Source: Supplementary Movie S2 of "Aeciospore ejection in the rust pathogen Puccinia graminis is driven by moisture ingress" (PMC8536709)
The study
The authors examine how the stem rust fungus Puccinia graminis discharges its aeciospores, which are packed in tube-like aecial cups on the underside of Berberis vulgaris (barberry) leaves. They combine electron microscopy, high-speed videography and a mathematical model.

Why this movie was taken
It is one of the high-speed recordings of aecial cups used to study spore discharge. Infected leaves were collected in the UK and kept at 4 °C; leaf fragments were then suspended over water and the cups sprayed with water mist. Filming was in monochrome with a Photron Fastcam SA-X2, a 12× zoom lens and added LED light; there is no fluorescent marker. Single panel, no structures labelled, no scale bar. The printed clock starts at +0.0 ms and reaches +11.5 ms over 115 frames, about 0.1 ms per frame; the paper gives 3000 frames per second as its recording rate, so the exact frame interval is uncertain. Some frames may be repeats.

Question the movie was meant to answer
Do spores leave the cup during the recording and, if so, when, singly or together, how fast and along what path?

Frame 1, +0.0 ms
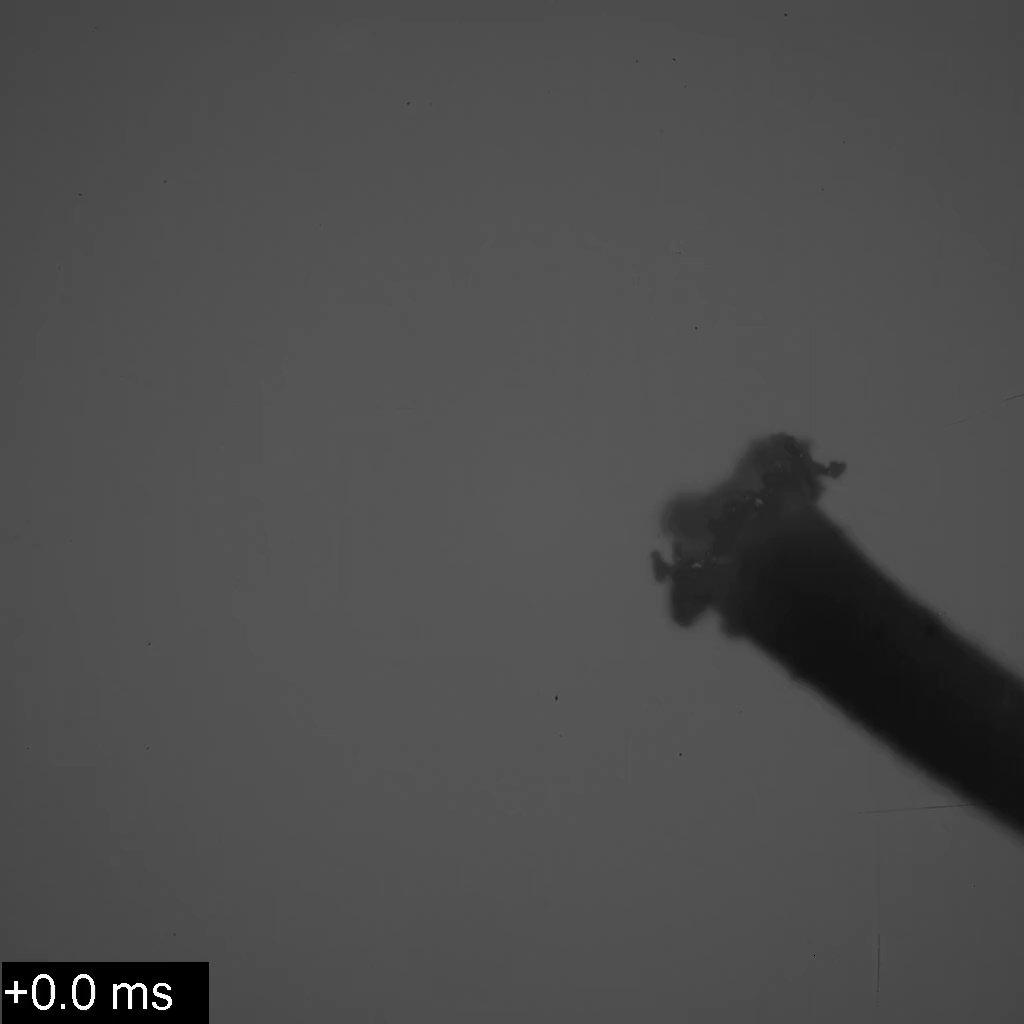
The aecial cup is an open, loaded spore tube with no discharge evident yet. It is the fruiting structure the rust builds on barberry: a one-cell-thick wall, the peridium, surrounds chains of dikaryotic aeciospores budded from fertile cells at the base, separated at first by small intercalary cells that later break down. Maturing spores are therefore pushed toward the mouth and press one another into facets. From other work on rusts, water uptake raises turgor in these packed spores until flattened contact faces round up abruptly, throwing spores free, singly or in groups; in nature they are carried by air to infect cereals and grasses. Misting the chilled cup supplies that water, and the recording tests whether, when and how spores leave.

Here the peridium has already ruptured at its tip, since the long tube ends in a ragged, outward-flaring rim. Small lumps cling to that rim, probably wall fragments and stranded spores, perhaps held by water films. The tube blocks the backlight, so the frame hides the spore packing, and its opacity fits a full cup without proving it. Nothing is clearly in flight off the mouth; the scattered specks cannot be called spores unless they move in later frames.

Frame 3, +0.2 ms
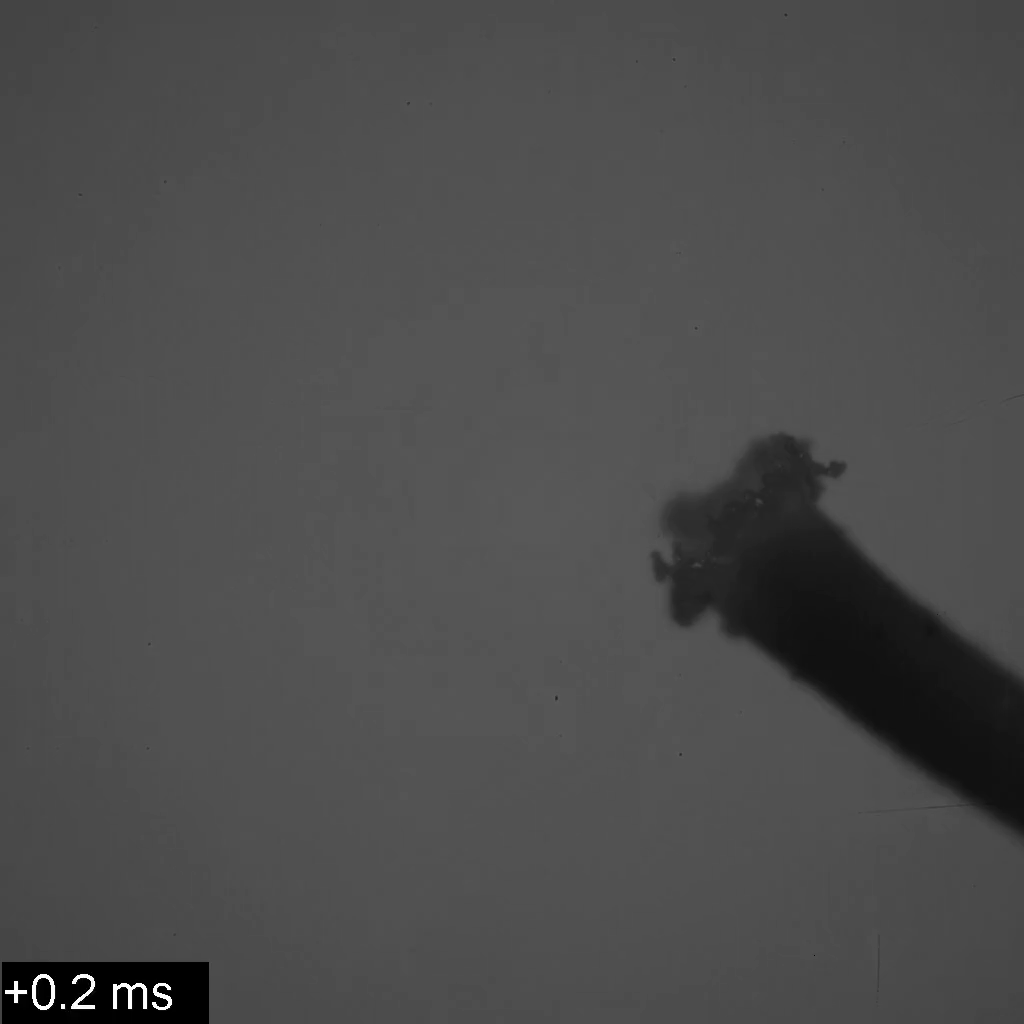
The aecial cup has not discharged over these 0.2 ms. The torn peridial rim and the lumps clinging to it hold their positions, and no spore or clump separates from the mouth. The tube wall neither bulges nor recoils, so there is no sign of a sudden pressure release inside it.

This stillness does not show that the spores are inactive. Water uptake through spore walls and the resulting rise in turgor should take far longer than a fraction of a millisecond, so packed spores could be storing strain without any outward movement. The alternative, that this cup is spent or too dry to fire, remains open.

The specks around the cup also stay fixed, so none is a spore in fast flight: at 1 m/s it would travel about 0.2 mm in this time, many spore diameters. A slowly sinking spore would barely shift, so longer tracking is needed to exclude that.

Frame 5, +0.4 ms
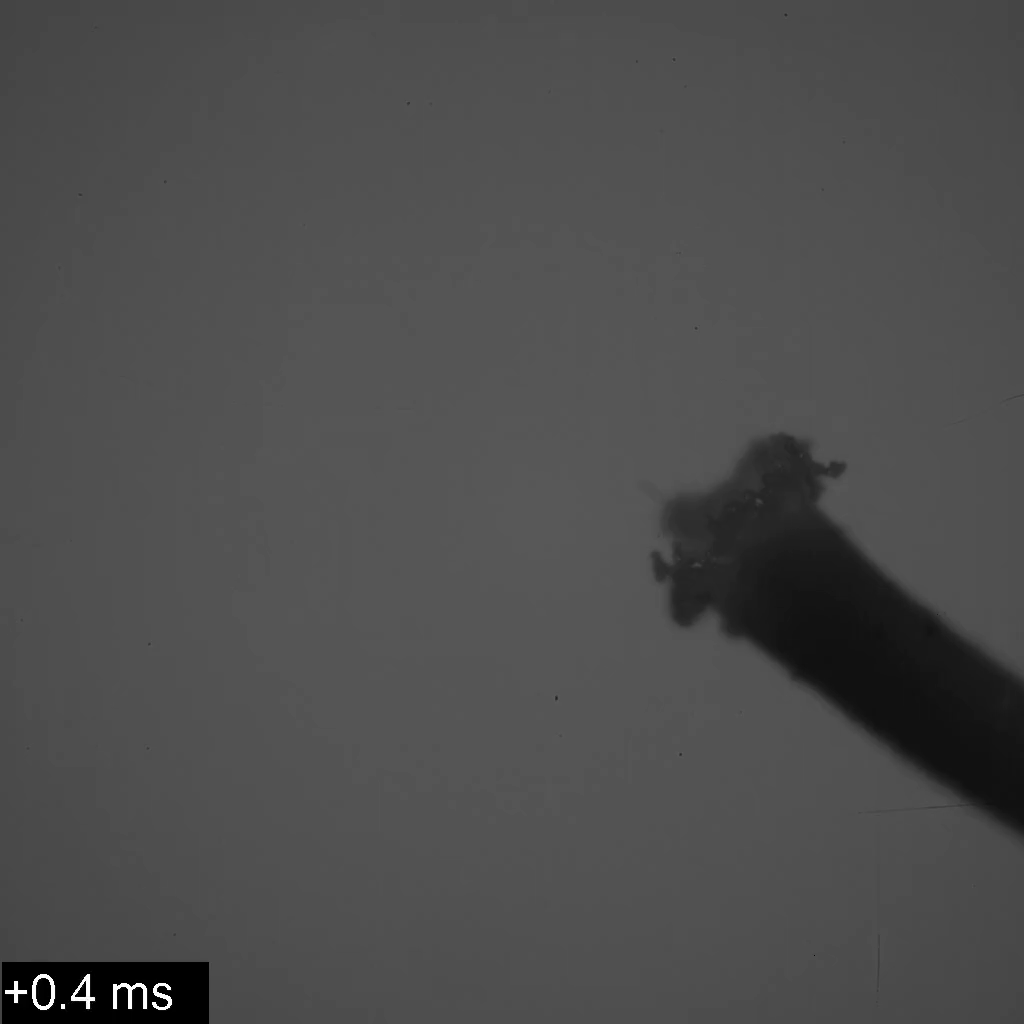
The cup is probably releasing its first spore or small clump. At +0.4 ms a faint, blurred streak appears just beyond the torn peridial rim, pointing outward roughly along the tube's axis; it was not clear at +0.3 ms. An aeciospore moving far enough during one exposure to smear would look like this, so the onset fits a fast launch better than slow sinking or drift. A water droplet or flicking wall fragment could look similar, and one frame gives neither a speed nor a spore count. If the streak moves farther out along the same line, the case for launch will be strong.

The rest of the rim, its clinging lumps and the tube wall stay still. If this is a launch, strain was therefore probably released locally, among a few spores, rather than by the peridium squeezing the whole tube. The spores' rounding up is hidden inside the opaque cup, so turgor as the driver remains an inference from other work.

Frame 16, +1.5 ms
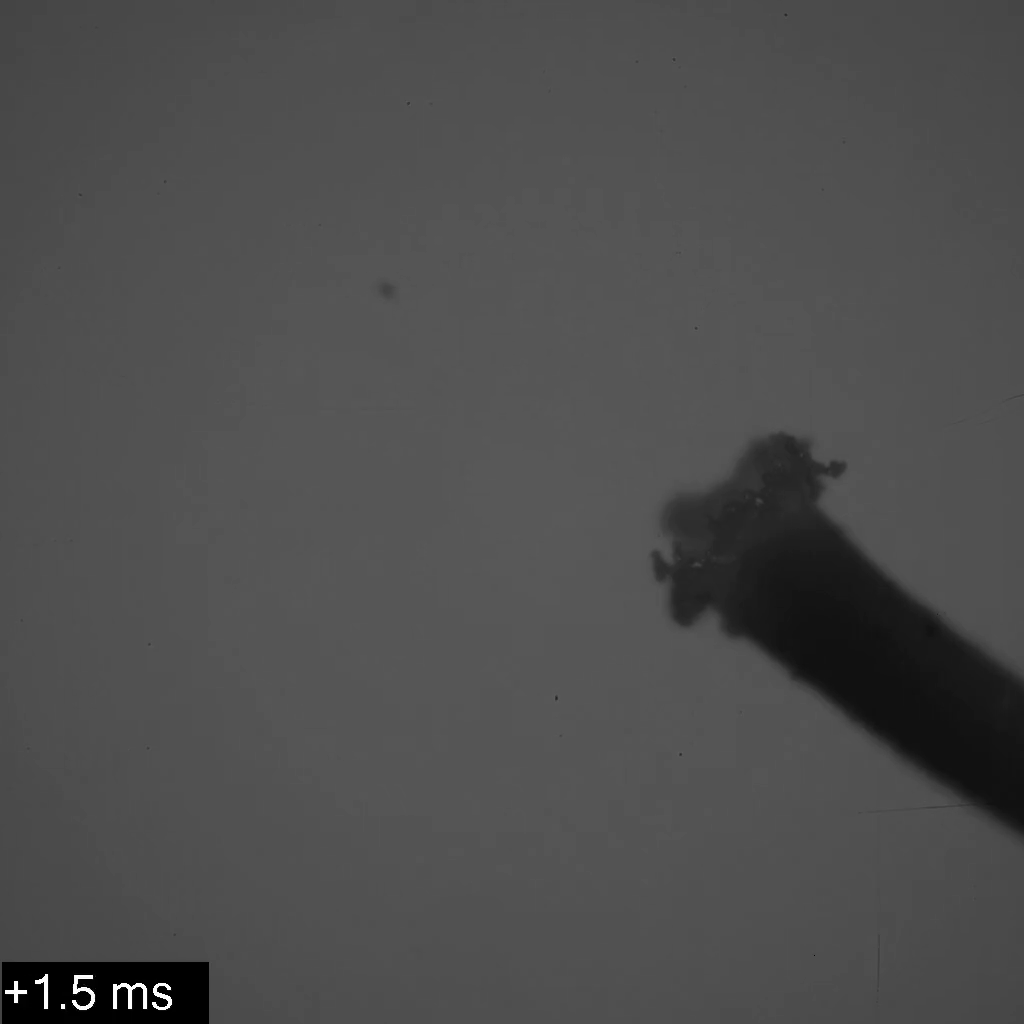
The cup has launched one projectile, most likely a single aeciospore or a tight clump, and air drag is now braking it. The streak from +0.4 ms separates from the rim and travels outward roughly along the tube's axis, which rules out a flicking wall fragment; an ejected water droplet is less likely but possible. It covers about seven of its own widths in the first 0.2 ms but only about two and a half in the last 0.2 ms, and its motion smear shrinks to a compact spot.

If it is about 18 µm wide, it slowed from roughly 0.6–0.7 to 0.2 m/s on the printed clock, or a third of those values at 3000 frames per second. Velocity decaying over about 1 ms is what viscous drag should do to a spore-sized body; a slower true frame rate would favour a clump. The path is straight at first and rises a little less steeply by the end, which gravity, adding about 0.01 m/s per millisecond, or a weak air current could cause.

No second projectile follows and the rim does not recoil, which strengthens the case for local release. The push itself ended at or before exit, since the body only decelerates afterwards.

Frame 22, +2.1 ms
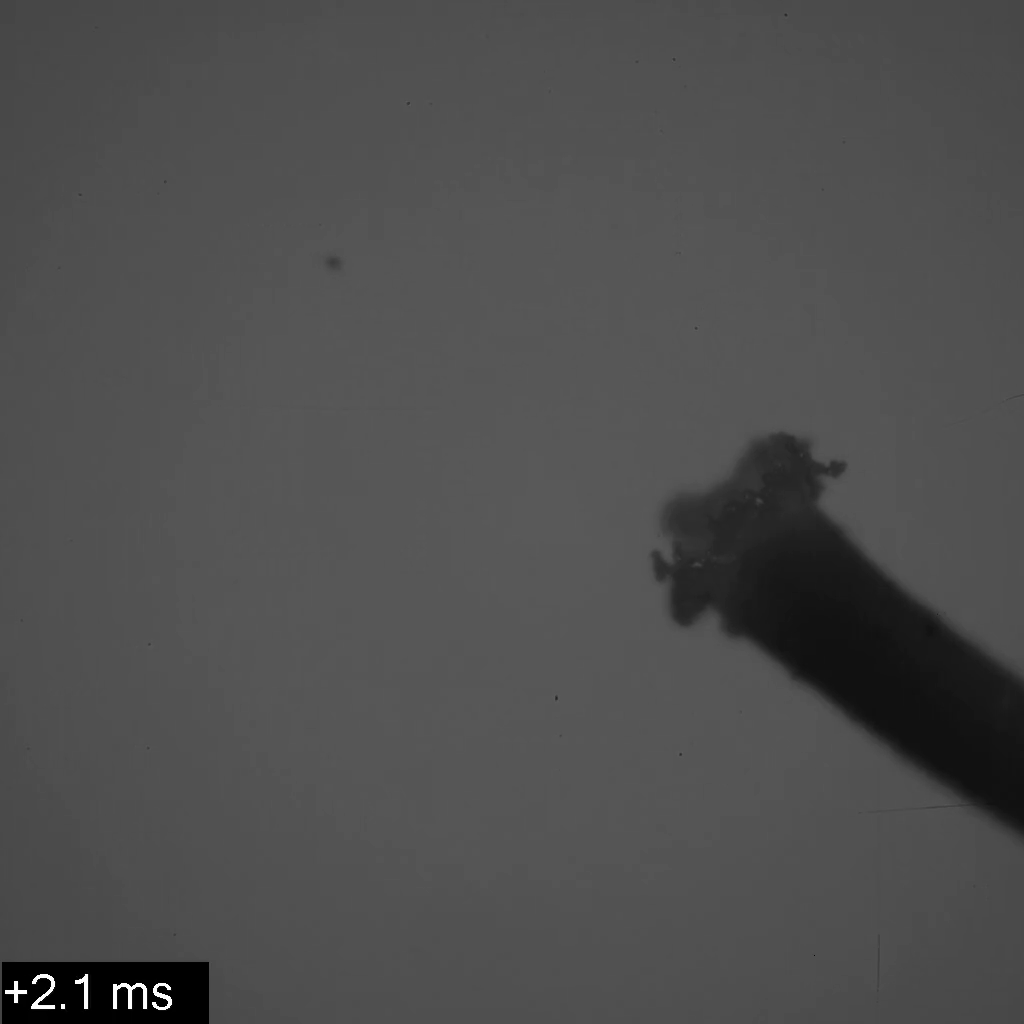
Air drag is still braking the spore or small clump, and the cup adds no further push. The body advances just over one of its own widths per frame at first but only about half a width by the end, covering nearly five widths in all. If it is 18 µm wide, its speed falls from about 0.2 to 0.09 m/s on the printed clock.

Read as simple viscous drag in still air, this decline gives a decay time near 0.7 ms on the printed clock, close to the 1 ms or less expected for one water-dense aeciospore. At 3000 frames per second it would be near 2.3 ms, fitting a clump of a few spores better, so the count stays open. Either way, only three or four more widths of outward travel should remain in still air.

The path flattens clearly, from about 33° to 20° above horizontal, because the rise fades faster than the outward motion. On the printed clock gravity could remove only a fraction of that upward speed in 0.6 ms, so air moving downward is probably helping; at 3000 frames per second gravity could account for it.

The torn rim and its clinging lumps stay still and nothing follows, so release remains a single, local event so far.

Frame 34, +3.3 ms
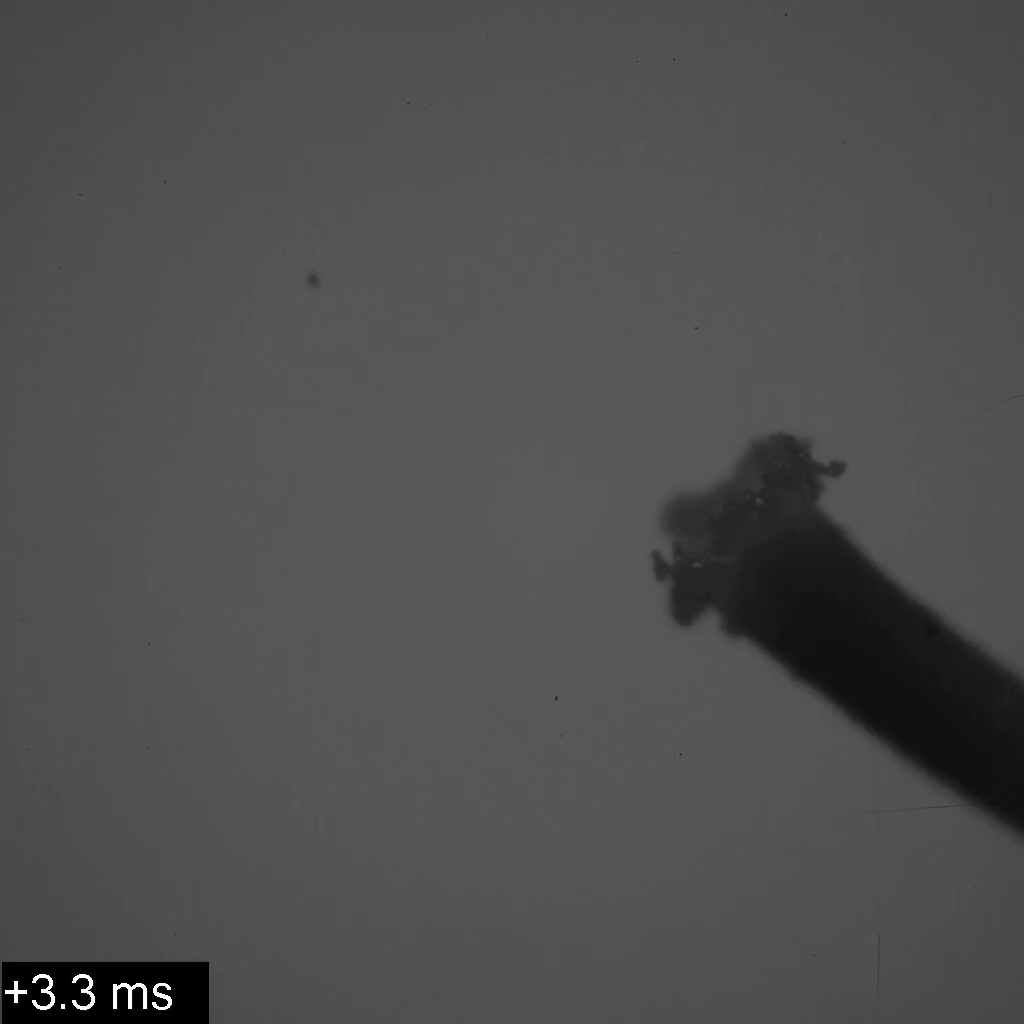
Air drag has now used up the launch momentum, and moving air is turning the spore or small clump. Its outward advance stops by about +3.0 ms, only about 1.7 body widths on rather than the three or four expected in still air. Its rise ends near +2.4 ms, then it falls with gathering speed, reaching about half a width per 0.2 ms of clock.

On the printed clock gravity alone cannot do this: an 18 µm body is already falling at about 0.05 m/s, where free fall since the turn would give only about 0.01 m/s. The whole curve instead fits drag pulling the body, with a decay time of about 1.1 ms, toward the velocity of air that moves down and back toward the cup. That decay time would suit one water-dense spore about 19 µm wide.

At 3000 frames per second the decay would take over 3 ms, suiting a clump, and gravity would count for more. The study's other discharge recording, however, prints a clock that steps by a third of a millisecond, as that rate requires, while this one steps by 0.1 ms, so the printed time is probably right.

The peridial rim stays still and releases nothing more.

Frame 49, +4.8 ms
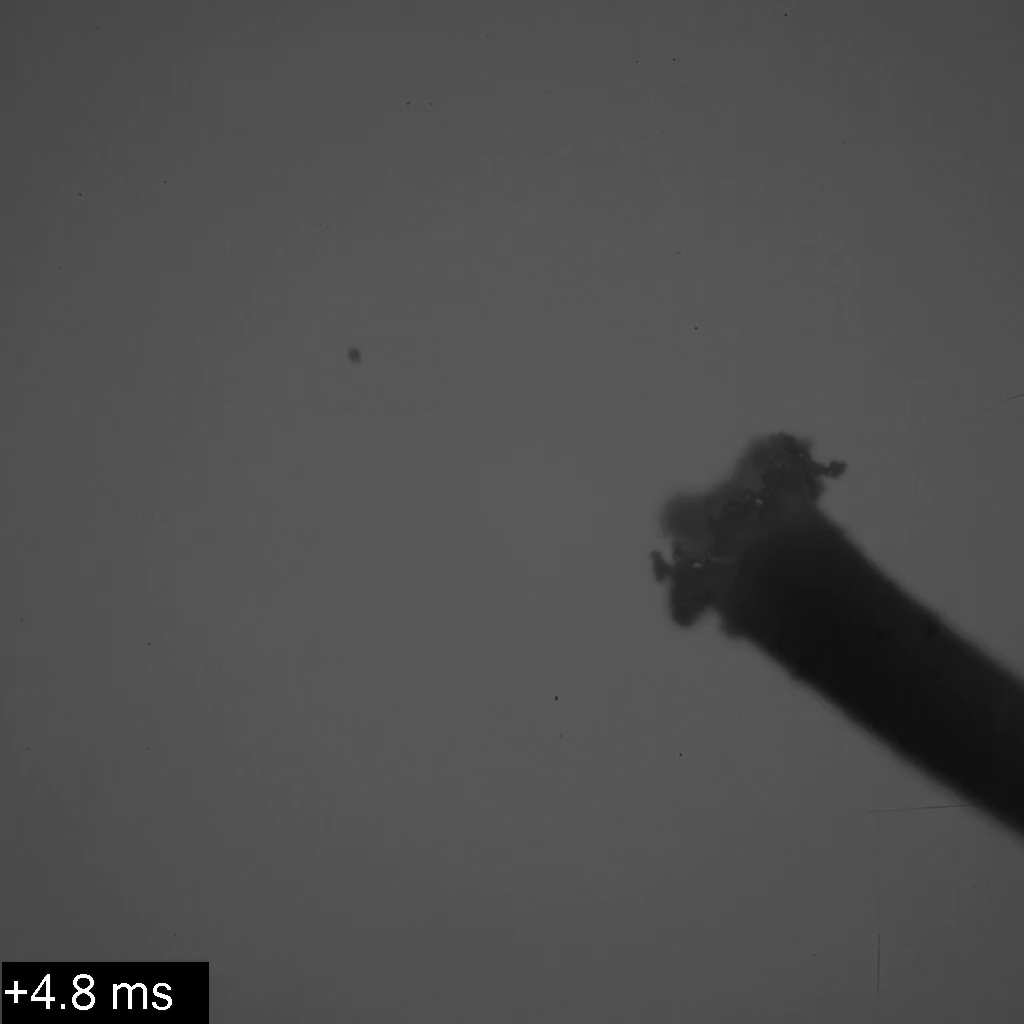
The discharged spore or small clump is being picked up by moving air more than it is falling under its own weight. It drops nearly six body widths, with its descent quickening from about 0.3 to 0.45 widths per 0.1 ms of clock. It also drifts about three widths back toward the cup side, and that drift roughly triples in speed. Launch momentum points away from the cup and gravity should act vertically, so an air current is the likely cause; drag needs only about a millisecond to bring a spore-sized body to the speed of the air around it, and the smooth approach seen here fits that.

If it is 18 µm wide, it now falls at about 0.08 m/s on the printed clock, several times the roughly 0.01 m/s at which one spore should settle, so most of the descent would belong to the air. At 3000 frames per second it would be about 0.025 m/s, and a clump or a weaker downdraught could explain it. The body looks slightly oblong by the end, but blur could contribute.

The peridial rim stays still, and no second release follows.

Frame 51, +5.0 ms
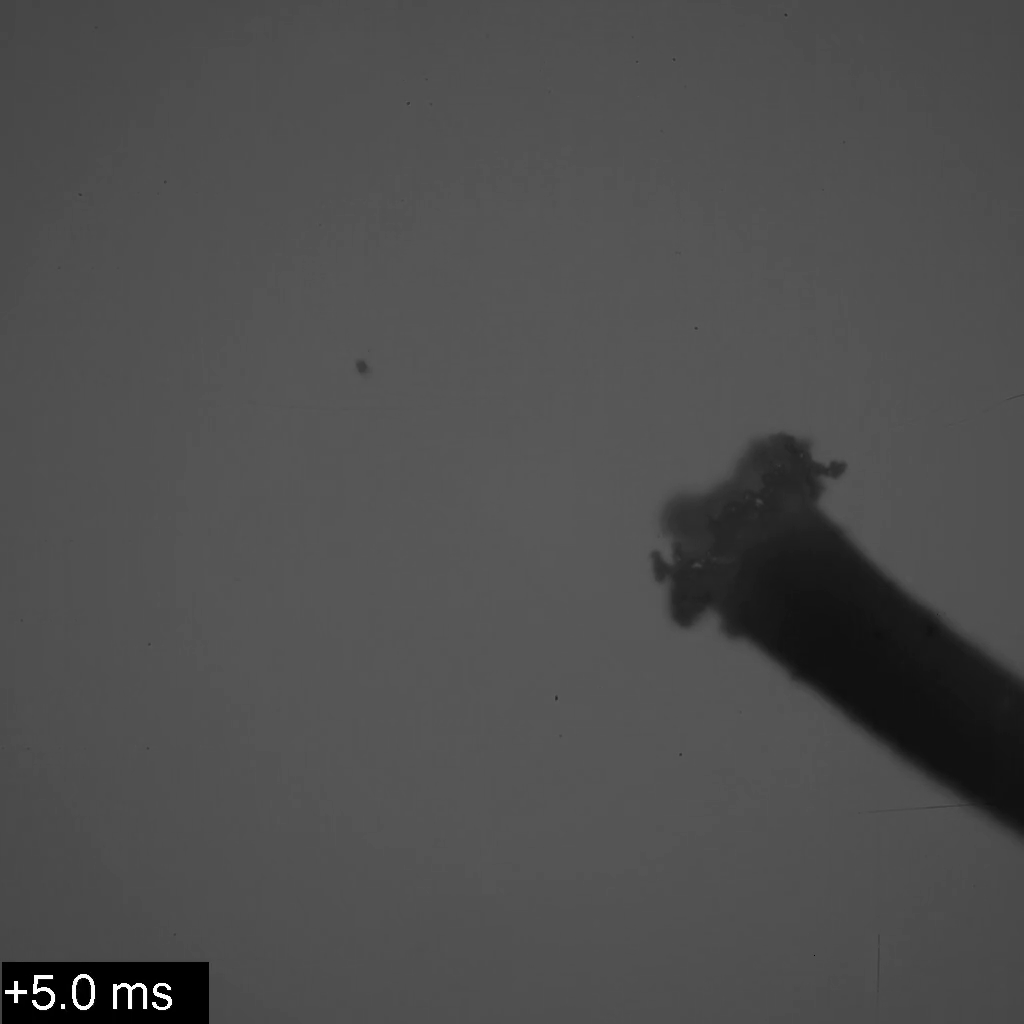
The discharged spore or small clump keeps sinking while moving air carries it back toward the cup side, now without clear further acceleration. It drops just under one body width and drifts about half a width, in two similar steps. At roughly 0.4 widths of fall per 0.1 ms of clock, it matches the rate at the end of the last interval. Weight and drag may therefore be near balance within the local air flow, although two steps are too few to show that it has reached a constant speed.

The body still looks slightly oblong, roughly along its direction of travel, so motion smear could explain the shape as well as an ovoid spore or a joined pair could.

The cup's torn rim, clinging lumps and tube wall show no movement, and nothing else leaves the mouth. The recording so far still shows one isolated release, but cannot tell whether the spores inside are still building turgor.

